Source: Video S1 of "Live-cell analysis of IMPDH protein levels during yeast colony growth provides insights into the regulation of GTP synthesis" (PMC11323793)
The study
The authors film budding yeast (S. cerevisiae) held in a monolayer in a constant-flow CellASIC microfluidic chamber and follow the level of Imd2, an IMP dehydrogenase isoform needed for GTP synthesis, in individual cells.

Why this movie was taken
It is the untreated condition (biological replicate B), strain KES002 in synthetic complete medium with no additions, at 30°C. Imd2 is tagged with GFP at its own locus, so GFP brightness reports Imd2 protein level. Nhp6a-TagRFP-T is a nuclear protein used to see nuclei and to help identify dead cells. The single panel appears to be an overlay of DIC with GFP (green) and RFP; the exact colour display is not stated, and yellow or orange probably includes RFP signal. Medium inlets are on the right side of the field. One focal plane, 40x objective, images every 30 min for about 50 h; no clock or scale bar is visible in the frames supplied.

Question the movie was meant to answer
How do cell number, cell appearance and the two fluorescent signals behave over time and across the field in untreated medium?

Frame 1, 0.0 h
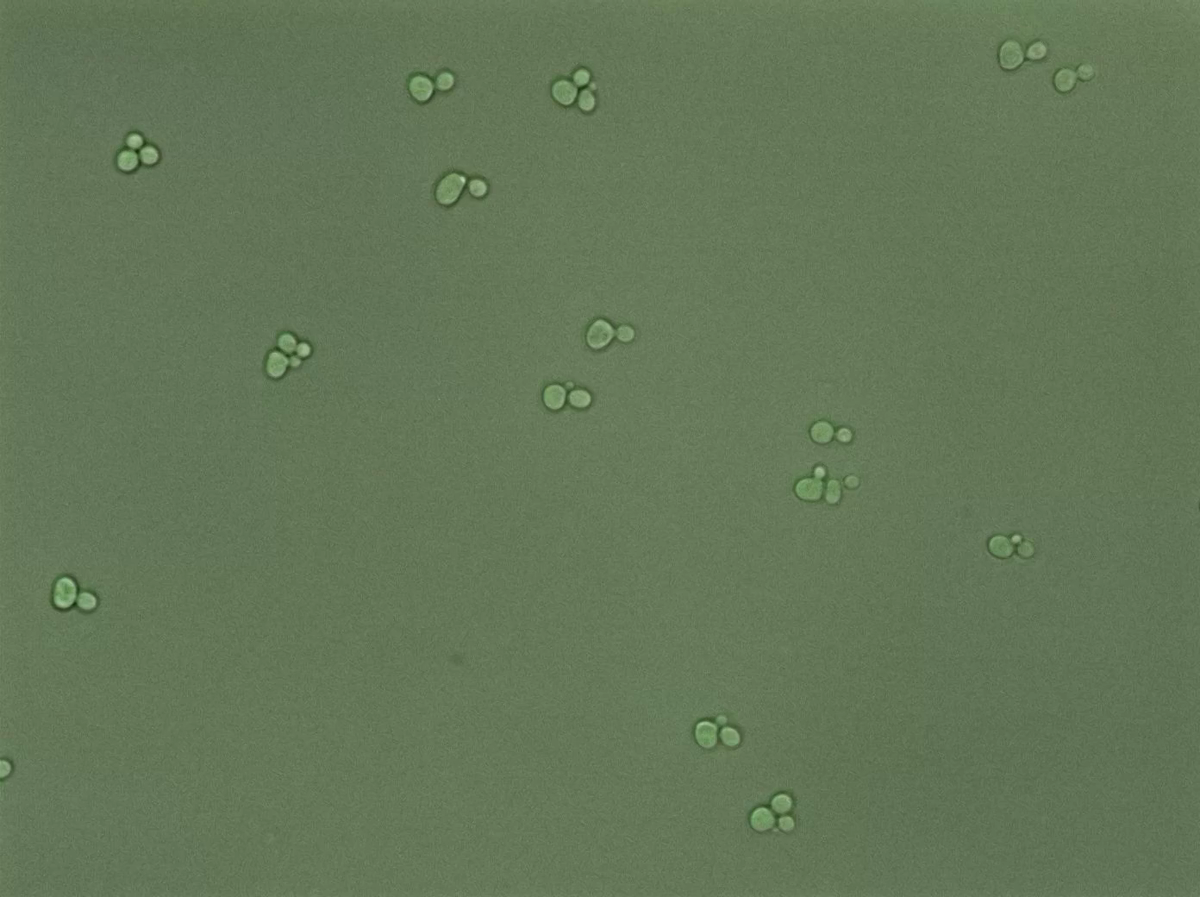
Budding yeast make GTP from IMP, and IMP dehydrogenase catalyses the committed step, IMP to XMP. Imd2 is one of the isoforms, and from other work its gene is controlled by guanine nucleotide supply: when GTP is plentiful, RNA polymerase II starts at upstream sites and the transcript is terminated early and degraded; when GTP falls, it starts downstream and makes functional mRNA. Imd2-GFP therefore reports how much enzyme each cell has accumulated, a slower readout than GTP itself. Nhp6a-TagRFP-T marks chromatin. With no drug added, the experiment asks whether colony growth alone, through crowding and local nutrient use, alters Imd2 while medium flows in from the right.

The cells are now founders at low density, about fifteen small groups of two to four bodies separated by open medium, so each should have ready access to nutrients. Many groups carry small buds beside larger mothers, and different bud sizes suggest an unsynchronised, proliferating population, although one frame cannot prove division. The cells look smooth and intact, with no obvious dead ones. Imd2-GFP is at most faint and fairly even between cells, but the whole background shares the tint, so a true basal level cannot be read. No distinct Nhp6a-marked nuclei are resolved.

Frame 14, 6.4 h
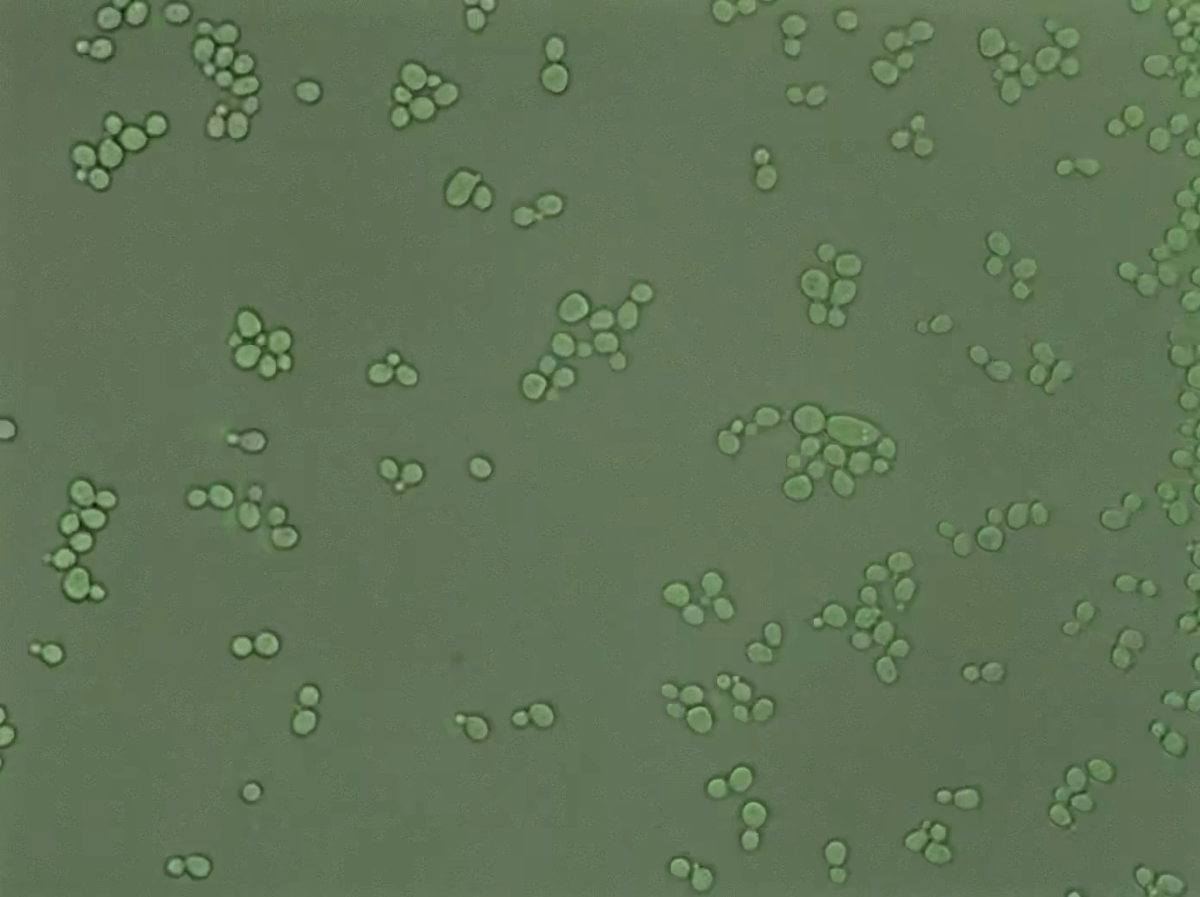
The population is proliferating by budding in fresh medium: several founder pairs have grown in place into clusters of roughly six to a dozen or more bodies, which confirms the division suggested earlier. Division is not the only source of cells, though. New pairs appear in empty medium and some groups lose members, so daughters are probably being released and carried by the flow, then caught again. Cells are now densest on the inlet side, and this mix of growth and transport means the count cannot give a clean doubling time.

In one right-of-centre cluster, a cell beside a large round mother lengthens markedly between about 3 and 4.4 h and stays long while its neighbours keep budding. It may be a bud that kept growing at its tip during a cell-cycle delay, a rare defect rather than a colony response.

Imd2-GFP shows no convincing rise, consistent with adequate GTP, and Nhp6a-marked nuclei remain unresolved.

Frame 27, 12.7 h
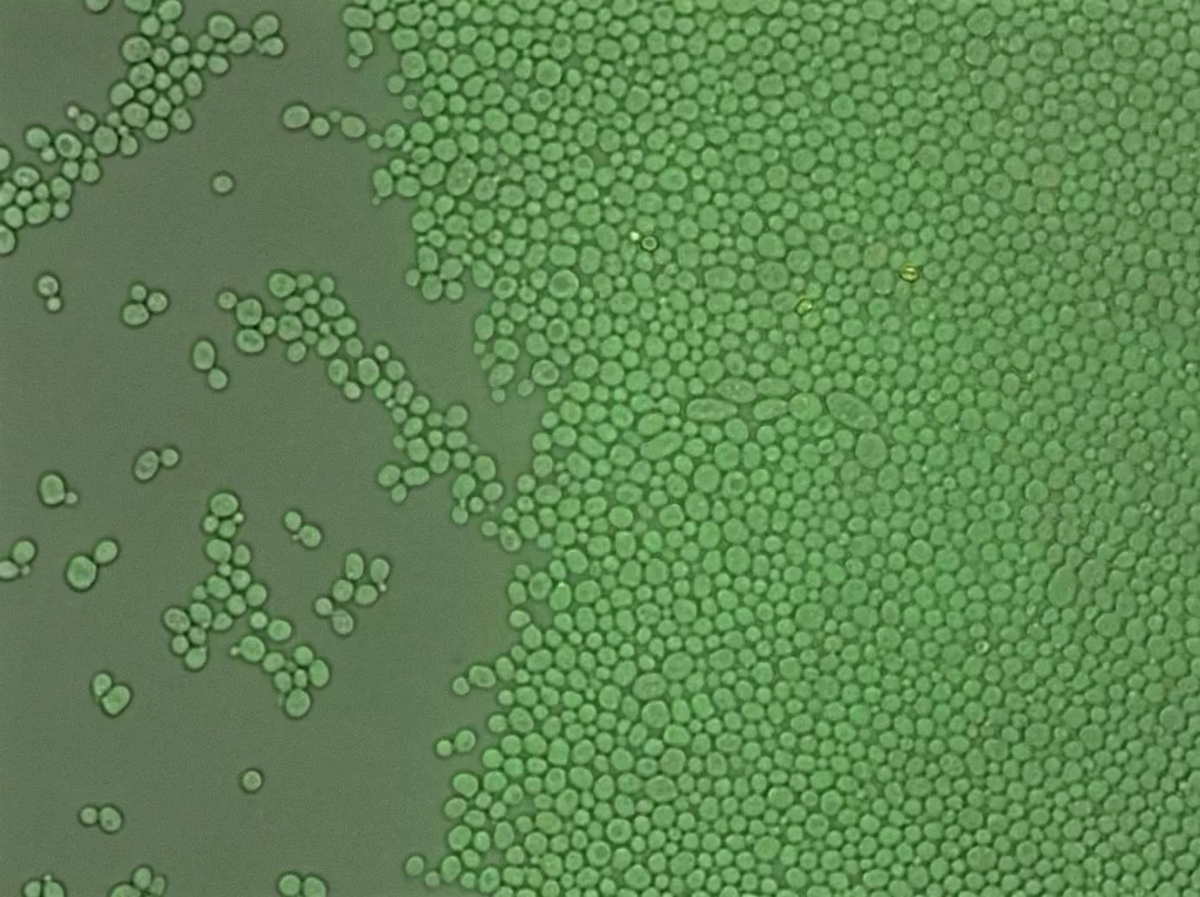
The yeast have switched from scattered clusters to a confluent monolayer that enters from the inlet side near 7 h, advances at a roughly steady pace and now covers about two-thirds of the field, absorbing clusters as it goes. The covered area roughly doubles in the last three hours, which dividing cells in and upstream of the sheet could probably supply. Clusters ahead gain cells more slowly, but they also lose daughters to the flow. The long cell hardly moves as the front passes, so the sheet is not simply shoving everything forward. Probably large cells are clamped under the ceiling while dividing neighbours, perhaps with smaller cells arriving from upstream, pack the gaps.

That long cell was not permanently arrested: further elongated cells appear beside it from about 7.4 h, before the front arrives, suggesting a defect persisting in its lineage.

Imd2-GFP looks stronger in the sheet than in isolated cells. Cells along the sheet's edge are paler, though, and a companion culture fed guanine shows nearly the same step on packing, so overlapping glow from neighbours is a likelier cause than induction. About three cells show intense combined signal, probably dead or dying; most look healthy, so crowding is not yet broadly lethal.

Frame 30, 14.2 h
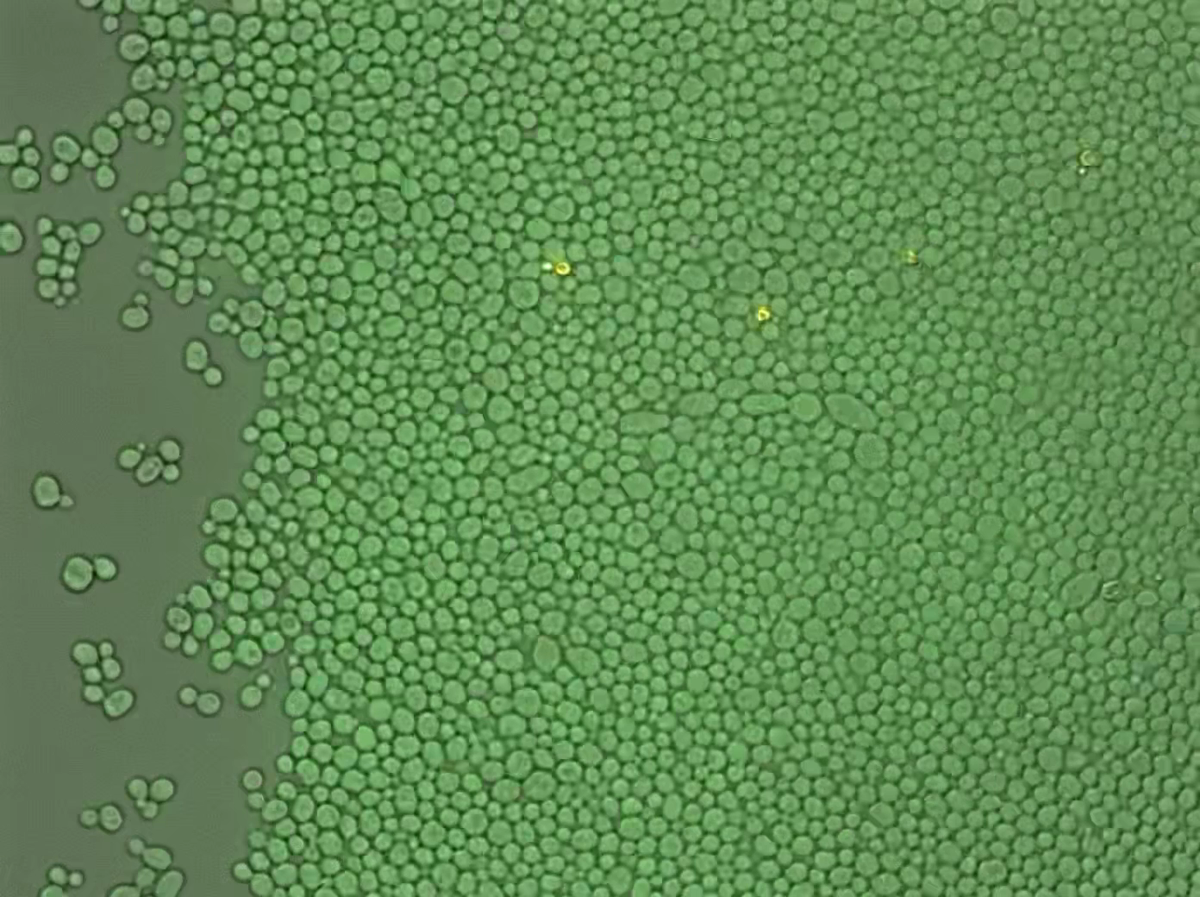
The sheet is still expanding, now covering about four-fifths of the field, and at least part of its advance is cells being pushed outward from within. Three shrivelled cells act as landmarks: the innermost barely shifts along the axis of advance, the next moves a few cell widths toward the front, and the one nearest it moves about twice as far. Growth and division between them, perhaps with arrivals from upstream, would produce this graded stretching, while the large long cell stays clamped.

Ahead of the front, one mother loses its large daughter, then bears a small bud that enlarges over the next hour. A cluster of dozens of cells also mostly vanishes within half an hour, presumably swept off. Slow cluster growth therefore reflects lost progeny more than slow division.

Two of the landmark cells brighten sharply, and a couple more shrivelled cells appear. This fits sporadic death, with Nhp6a-TagRFP-T or autofluorescence contributing. Imd2-GFP shows no clear change in healthy cells.

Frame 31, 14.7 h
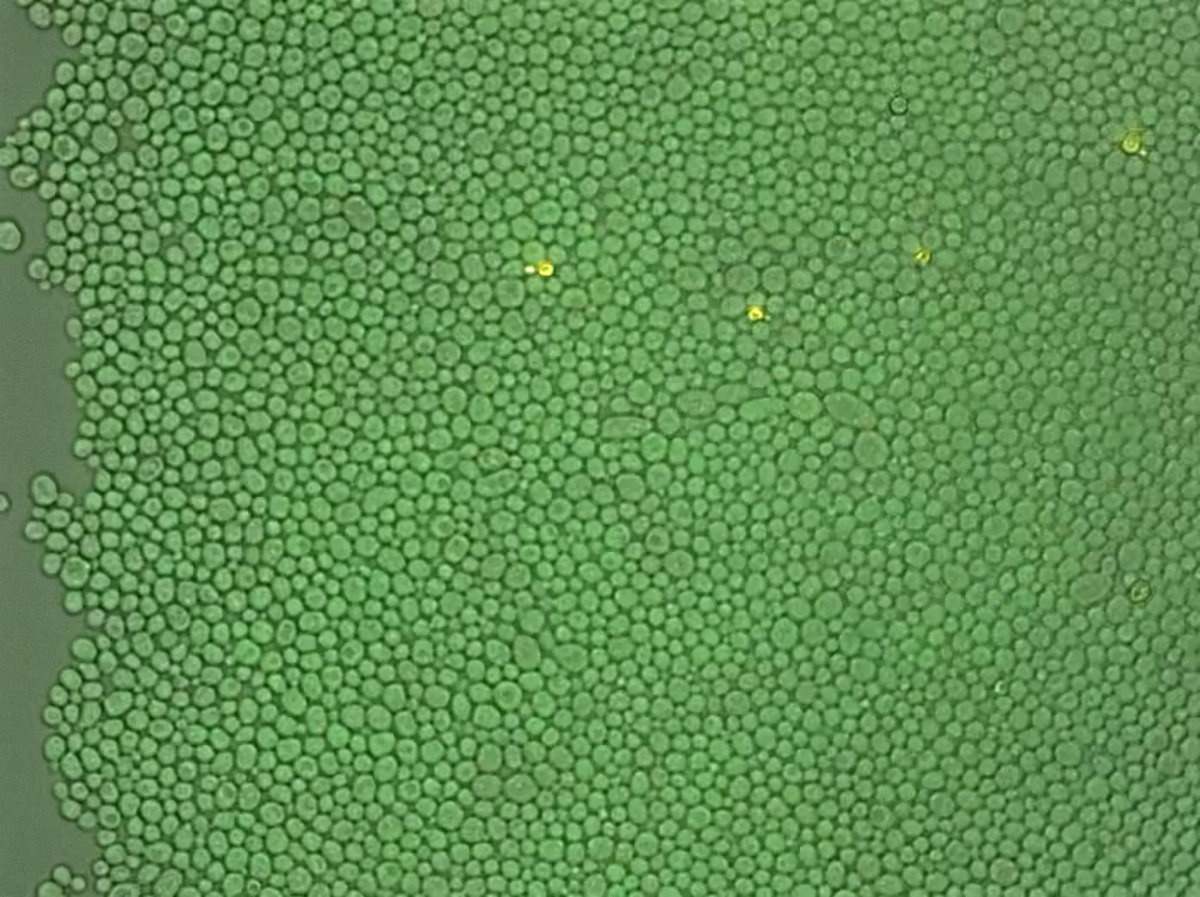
The yeast sheet is now spreading outward from its interior in both directions, as expected of a dividing population under confinement. The shrivelled landmarks nearer the front move outward, while those closer to the inlets move toward the medium supply, and the large elongated cells between them stay put. That reversal is hard to explain by cells arriving from upstream.

Landmark spacing stretches by only about a tenth in half an hour, too little to account for the front closing more than half the remaining gap. Faster movement near the edge and capture of loose cells probably supply the rest. One large mother ahead of the front hardly shifts as smaller cells surround it, supporting clamping under the ceiling.

Imd2-GFP shows its first hint of a rise. Cells in the middle of the sheet now look slightly brighter than those near the inlets at similar packing, whereas a guanine-fed companion culture stays closer to even across its sheet. Edge cells look paler still, but that contrast occurs with guanine too and is probably less glow from neighbours. The shrivelled cell nearest the upper inlet side brightens after its shape had already deteriorated, and another abnormal, dark-rimmed cell appears, consistent with sporadic death.

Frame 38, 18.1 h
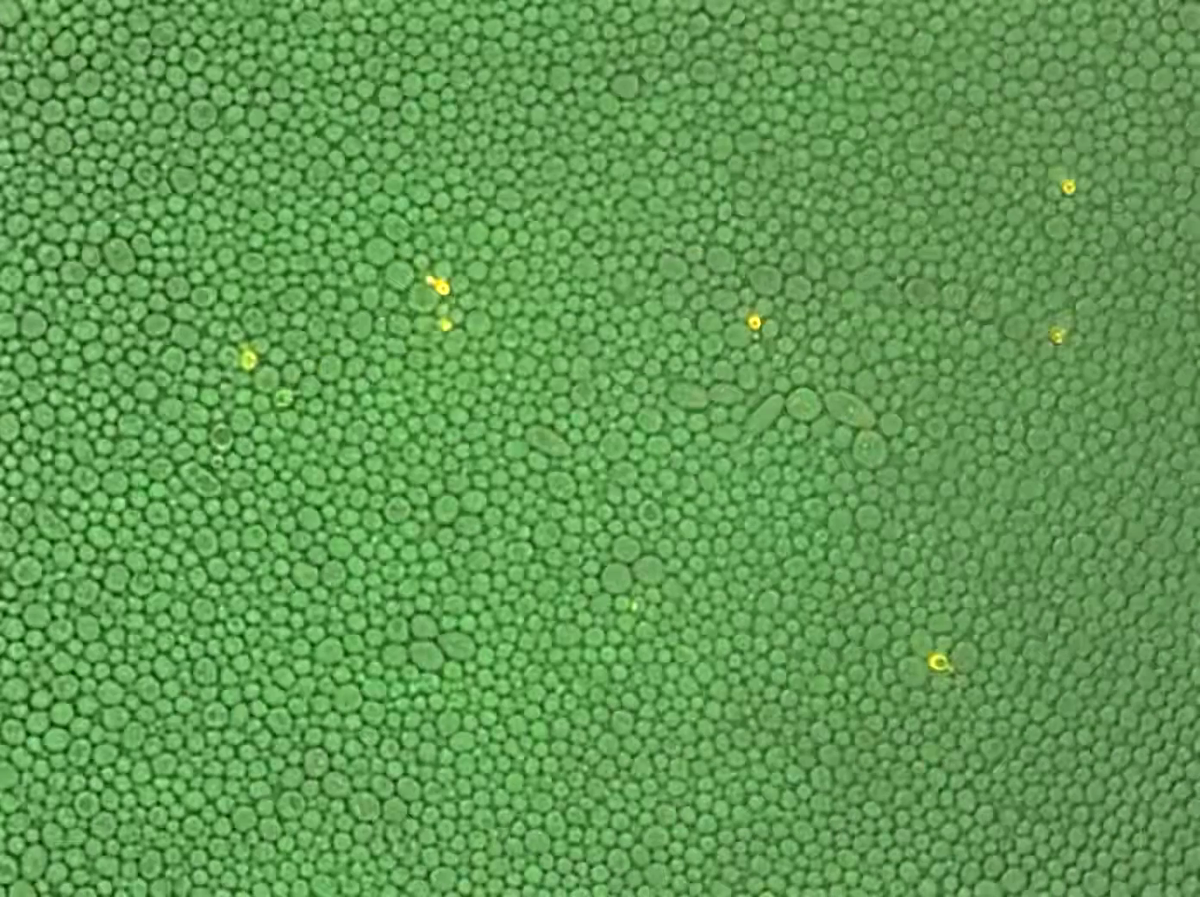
The yeast sheet fills the field, and the interior keeps expanding along the flow axis at roughly 17% per hour, with almost no sideways spread. The outer shrivelled landmark drifts away from the inlets, the middle one barely moves, and another moves toward the inlets, so the outer pair's separation grows by about 60% in 3.4 h. The landmark closest to the supply leaves the field. This supports division inside the sheet more than arrivals from upstream. The advance was not steady: near 15.7 h the edge broke open again before closing by 16.7 h, probably because loosely held cells were swept off. The large, elongated cells stay put, still consistent with clamping.

Deaths become more frequent but remain rare among apparently healthy neighbours. The dark-rimmed cell noted earlier has now brightened, and a second does so later, supporting damage before the combined signal rises.

Imd2-GFP is now rising in intact cells: mid-sheet cells gain about a quarter above the cell-free background since 14.7 h, while cells near the inlets change little. A guanine-fed companion culture packs just as tightly without brightening, and its signal is nearly even across the field, so neighbouring glow and uneven illumination are poor explanations. Cells downstream probably run short of guanine nucleotides and make more Imd2.

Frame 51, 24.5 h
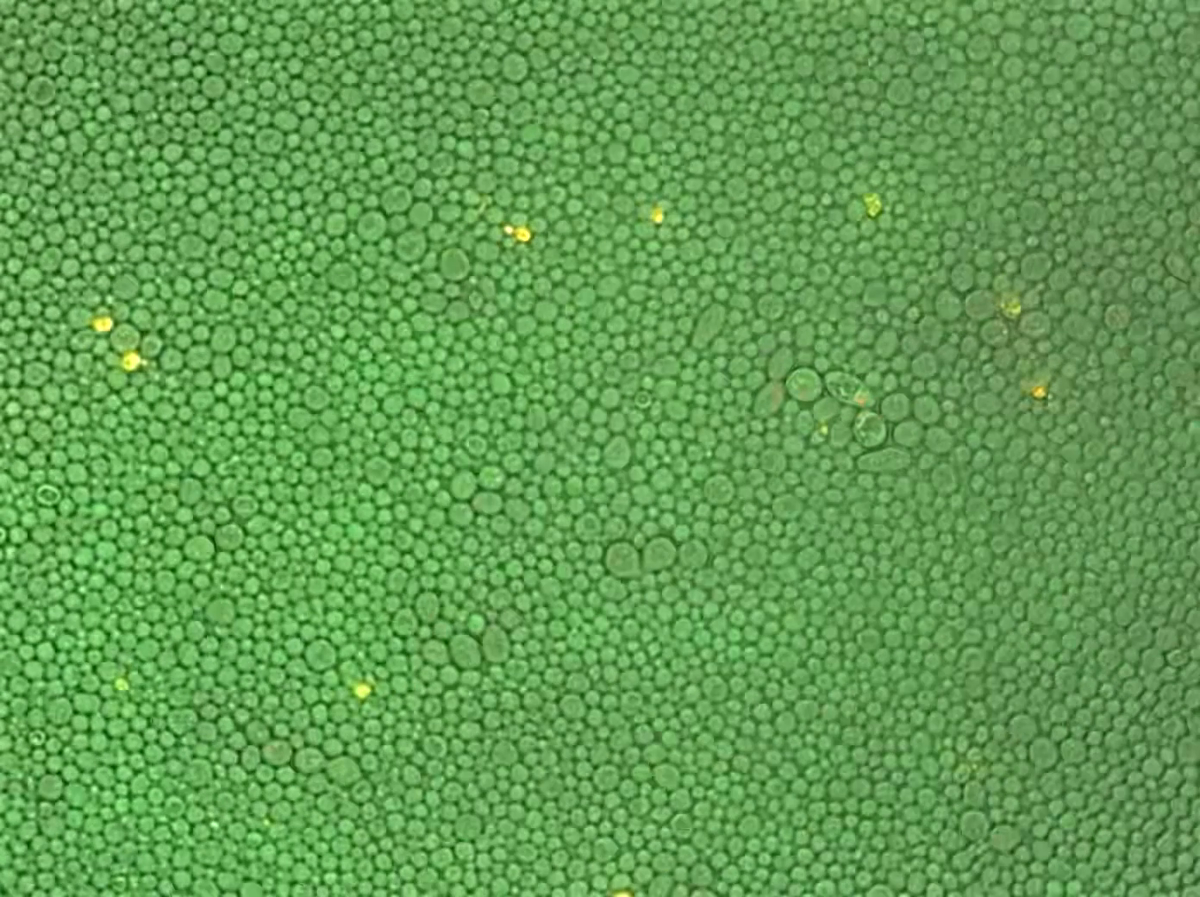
The yeast sheet keeps growing as a crowded layer that discards cells from both sides, but its growth is slowing: stretching along the flow axis falls from about 17% per hour near 18 to 20 h to about 5% per hour by 24.5 h. Bright dying cells outward of the clamped elongated group drift away from the inlets until about 23 h, while those on its other side move toward the supply, and several leave the field. In the final hour an upper band of bright cells slides abruptly toward the inlets, too fast for division and probably a slip as packing gave way.

Cells far from the inlets now look smaller and more tightly packed. Probably smaller interior cells replaced those expelled, though poorer nutrition or compression could also reduce size.

Deaths stay sporadic: the dark-rimmed cell near the outward pair brightens by about 20 h, but a pale-rimmed one stays dim for two hours, so not every damaged cell gains signal.

Imd2-GFP climbs to a high plateau from about 22 h. Far-side cells now stand about 60% further above the cell-free background than cells near the inlets, and the guanine-fed culture shows no such climb. So induction is a colony response shaped by distance from fresh medium. Upstream cells probably strip purines or other nutrients, leaving those downstream to make more of their own GTP.

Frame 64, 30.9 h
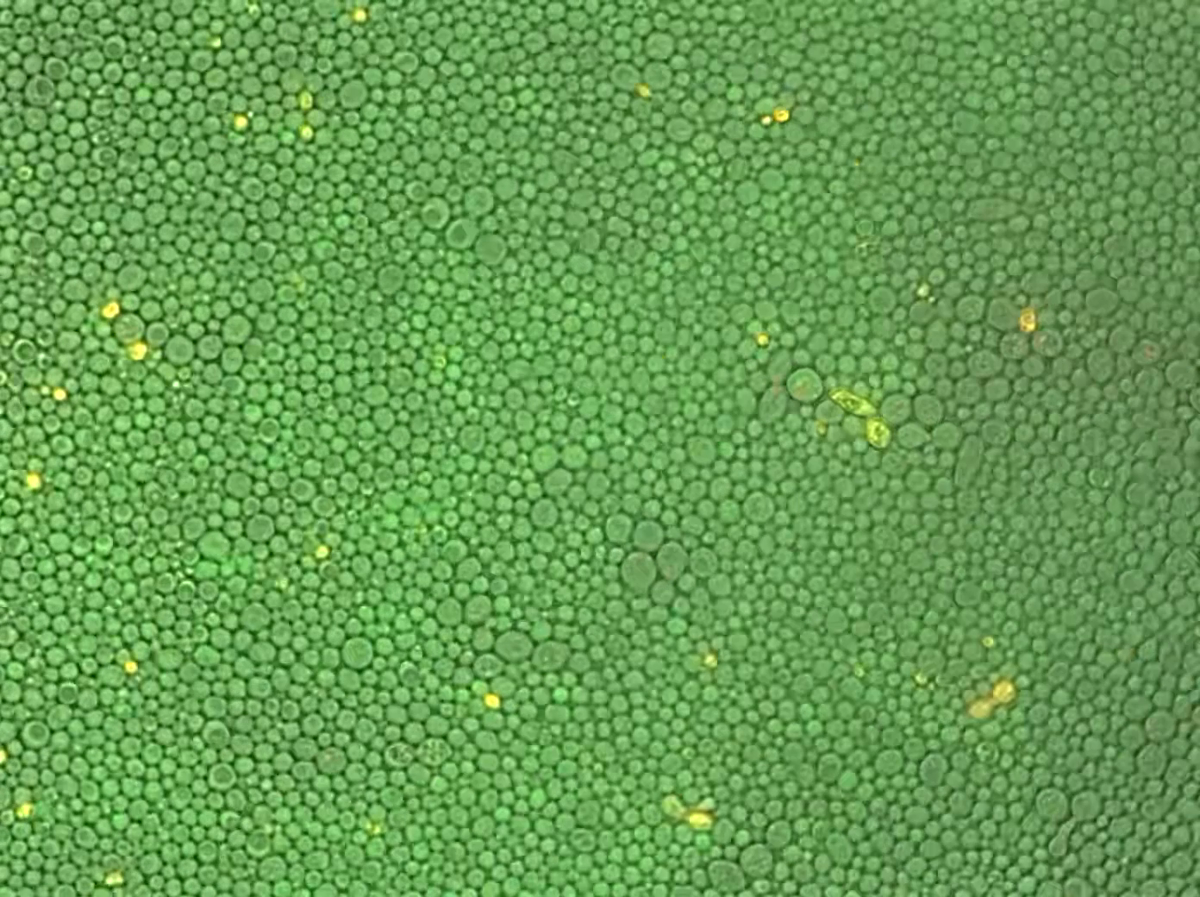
The yeast sheet now expands almost entirely toward the inlets, and slowly: about 2% per hour after 27 h. Dying cells furthest from the supply barely move, one midway shifts several cell widths, and those closer in travel further or leave the field. Division between them explains this gradient, and stalled outward drift suggests packing beyond the field now resists expansion. The upper band's slide was not one isolated slip: it continues, fastest around 25.5 to 27.5 h. Another bright pair enters from the lower edge and moves in bursts, consistent with repeated jamming and yielding.

Within the clamped group, an elongated cell and its neighbour deteriorate: their contents look granular and disrupted before 27 h, then both shrink and gain combined signal between 27.0 and 27.5 h, brightening through 30.9 h. This looks like death, not Imd2 induction, and the large round cell beside them does not follow. Bright cells more than double across the field, though some are imported.

Imd2-GFP has stopped rising in intact cells and eases slightly on the far side, as growth slows, while staying clearly above the inlet side. Cells cross part of this gradient as they move inletward, so better-fed cells probably make less Imd2 and dilute what they carry by growth. A few small cells beside a large round far-side cell are distinctly brighter without matching longer-wavelength signal, so induction differs between cells.

